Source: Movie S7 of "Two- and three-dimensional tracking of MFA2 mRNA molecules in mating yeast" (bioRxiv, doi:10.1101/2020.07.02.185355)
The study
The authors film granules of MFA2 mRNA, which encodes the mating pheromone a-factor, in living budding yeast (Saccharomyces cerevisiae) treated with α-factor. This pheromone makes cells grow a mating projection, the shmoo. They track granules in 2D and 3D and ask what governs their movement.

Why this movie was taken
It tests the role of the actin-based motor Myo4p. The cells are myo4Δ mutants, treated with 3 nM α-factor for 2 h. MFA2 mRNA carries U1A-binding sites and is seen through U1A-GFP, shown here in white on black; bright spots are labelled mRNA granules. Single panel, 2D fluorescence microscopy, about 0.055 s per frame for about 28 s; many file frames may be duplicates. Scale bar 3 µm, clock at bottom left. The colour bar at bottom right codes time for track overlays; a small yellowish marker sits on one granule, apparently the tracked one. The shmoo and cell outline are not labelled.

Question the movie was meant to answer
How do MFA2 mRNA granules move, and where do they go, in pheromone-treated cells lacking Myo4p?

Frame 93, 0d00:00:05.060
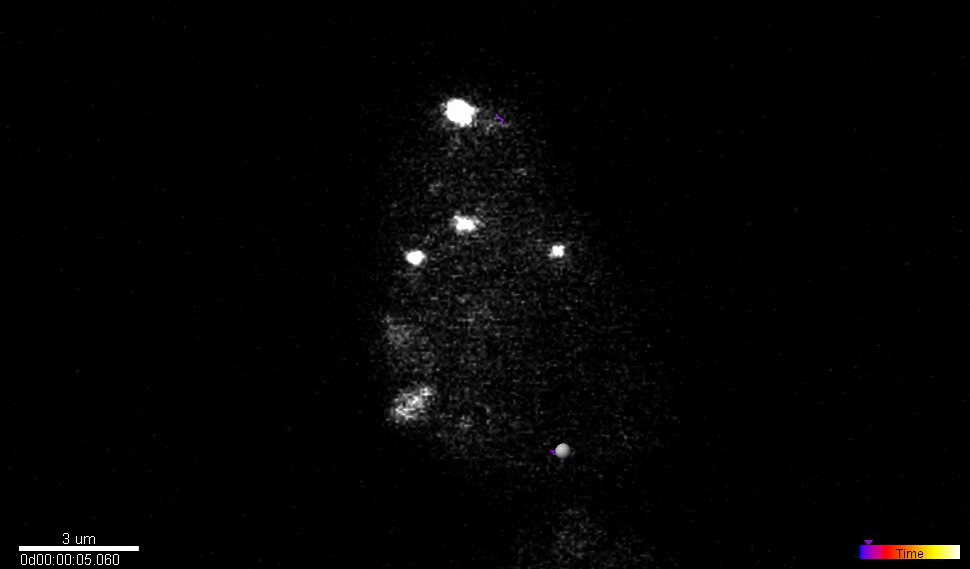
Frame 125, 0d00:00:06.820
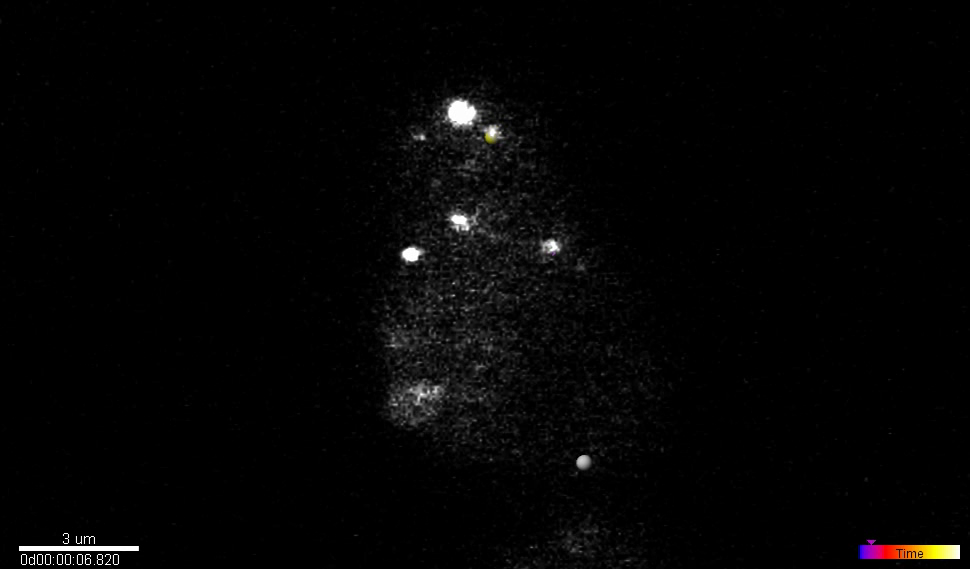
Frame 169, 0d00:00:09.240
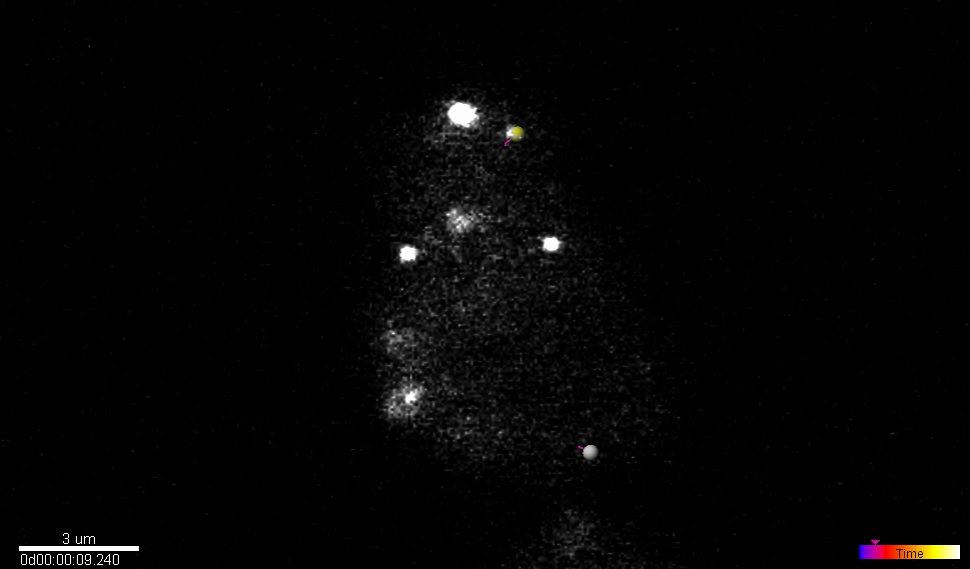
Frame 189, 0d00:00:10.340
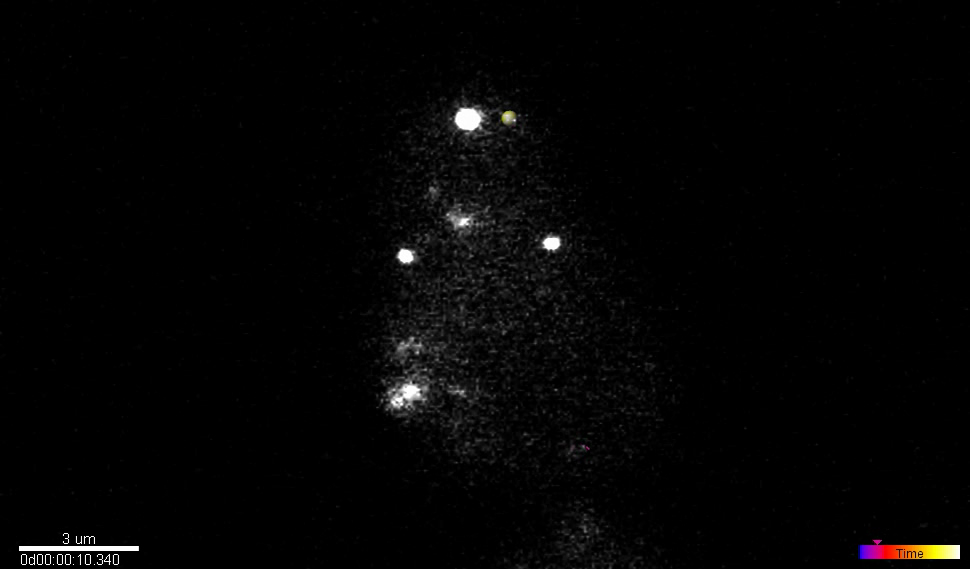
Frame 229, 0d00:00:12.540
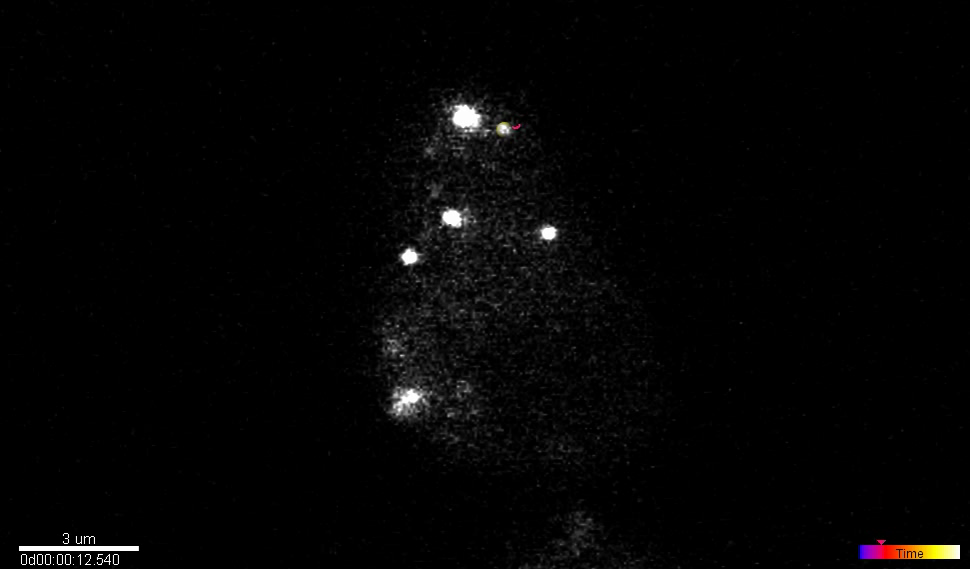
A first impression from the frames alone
Two granules more than 2 µm apart drift the same way together for about 16 s, then decouple. Seen: between about 5 and 21.5 s the midway granule nearest the tip shifts about 0.6 µm toward the cell side that carries the large cluster. The granule across the cell shifts about 0.5 µm the same way. Their separation stays near 2.3-2.6 µm throughout. Over the same period the brightest tip granule and the edge granule show no comparable shift, so simple whole-cell drift does not explain it. From about 21.5 to 24.6 s the granule across the cell returns outward by roughly 0.6 µm while the midway one stays, and the separation grows to about 2.9 µm. The notes judged these granules over short intervals, called them nearly still or independently jiggling, and missed the cumulative shared drift. Inference: both may ride on one slowly moving body, such as the nucleus, vacuole or an ER sheet near the shmoo neck, or in one local flow, and one later slips off. Two random walks could coincide by chance. Distances are estimated by eye from the contact sheets.

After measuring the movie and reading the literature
Two mRNA granules drift alike, probably by chance
In one pheromone-treated yeast cell lacking the motor Myo4p, two mRNA granules about 2.5 µm apart both end up half a micrometre to the same side after 16 seconds, but their steps are uncorrelated, so chance explains it better than riding together on one rigid body; a weaker link cannot be excluded.

The first reader noticed that two interior MFA2 mRNA granules, more than 2 µm apart in a shmooing myo4Δ cell, slide to the same side between about 5 and 21.5 s, after which one springs back. A shared carrier, such as nucleus, vacuole or ER, was proposed. This is one pair in one cell, with no organelle marker and no second myo4Δ movie, so the carrier cannot be tested directly.

The net displacements are correct. The midway granule moves -0.55 µm and the one across the cell -0.47 µm, with separation 2.29-2.66 µm, whatever the tracker radius. The across-cell granule then moves outward 0.44 µm within 1.6 s while its partner stays. Haze and outline shift by about 0.05 µm or less in the window.

Granules on one rigid body should step together. They do not: in the window their x steps correlate at -0.03, 0.08 and -0.13 for lags of 1, 3 and 5 s, against 0.93 for a simulated common body at 3 s. The 10 s value, 0.58, is within the null (p 0.19). Removing a straight line takes the position correlation from 0.92 to 0.04. They move in different thirds of the window, one moves in y and the other does not, and the edge granule also makes a -0.26 µm excursion before returning.

How surprising is the match? Some pair among four independent shuffled granules does as well in 15-24% of runs for blocks up to 6.6 s, but only 2.9% for 9.2 s blocks; had this exact pair been named in advance, 2-5%. The pair was chosen by eye, so the first figure is the fair one, yet the others count against easy coincidence. The test also has little power for partial coupling: 26% at half the variance shared. In wild type, 0 of 2 movies shows coupled drift, and pairs with uncorrelated steps share 0.30-0.35 µm.

The separation does grow, but step correlation does not fall afterwards. The clearest co-movement is later and involves the midway and edge granules (0.92 in x, p 0.001). It is small, brief, chosen after looking, and may be whole-cell motion.

The source plots the across-cell granule in Figure 8D as vibrational, and its Figure 9 model places granules on ER. The passages I read make no pairwise comparison.

Verdict: real net shifts, no evidence of a rigid shared carrier, chance the likeliest cause (about 70%), weak slow coupling left open. Many cells with a nuclear or ER marker would settle it.

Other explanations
(a) Both ride rigidly on one slow body and one slips off: about 5%. For: similar net x shift, stable separation. Against: step correlation far below 0.75-0.98 expected for a common body; C's 0.35 µm y motion absent in M. A dim interior haze moved left about 0.5 µm mostly before 11.6 s and then returned, whereas M moved mostly after 10.5 s; the haze is unidentified. (b) Weak, slow, partly shared flow or deformation: about 18%. For: 0.58 at 10 s lag; prespecified-pair odds of 2-5%; 50% shared variance would be missed in 74% of runs. Against: the 10 s value is inside the null (p 0.19) and E and T do not follow in net. (c) Stage drift or whole-cell rocking: about 4% for this window. (d) Defocus or tracking bias: about 3%; M dims by 30-40% at 6-11 s, which could hide some of its motion, but tracker radius does not change the result.

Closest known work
PMC7650813 (opened, passages) is nearest: the published version of the source, with the same movement classes; no pairwise displacement analysis in the passages read. It cites Lange 2008 (not opened) for directed co-transport of ASH1 and IST2, different from parallel drift of spots 2.5 µm apart. PMC12262303 (opened, passages): ER-tethered condensates under hyperosmotic stress, the same carrier idea in another system. PMC10027447 (opened, passages): large particle-to-particle differences of 40 nm tracer diffusion in fission yeast. PMC10312499 (opened, passages): P-bodies and cytoplasmic diffusivity. PMC4053424 (not opened, search result): P-body transport from mother to bud. Left as new: nothing established; only the untested pairwise measurement in one cell.

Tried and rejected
Cell drift: haze/outline registration with imposed-shift control. Tracking bias: three radii. Organelle carrier: dim haze followed, out of step with M. Chance: block-shuffled nulls at five block lengths, pair-specific and any-pair, plus power at five coupling strengths; the null flips block signs, so it treats persistence longer than a block as chance only in part. Wild type: S3 seeding put two seeds on one granule in checks and was corrected; S5 ran out of memory in a check and was redone in a check. Not run: z motion, outline tracking at single-frame resolution.

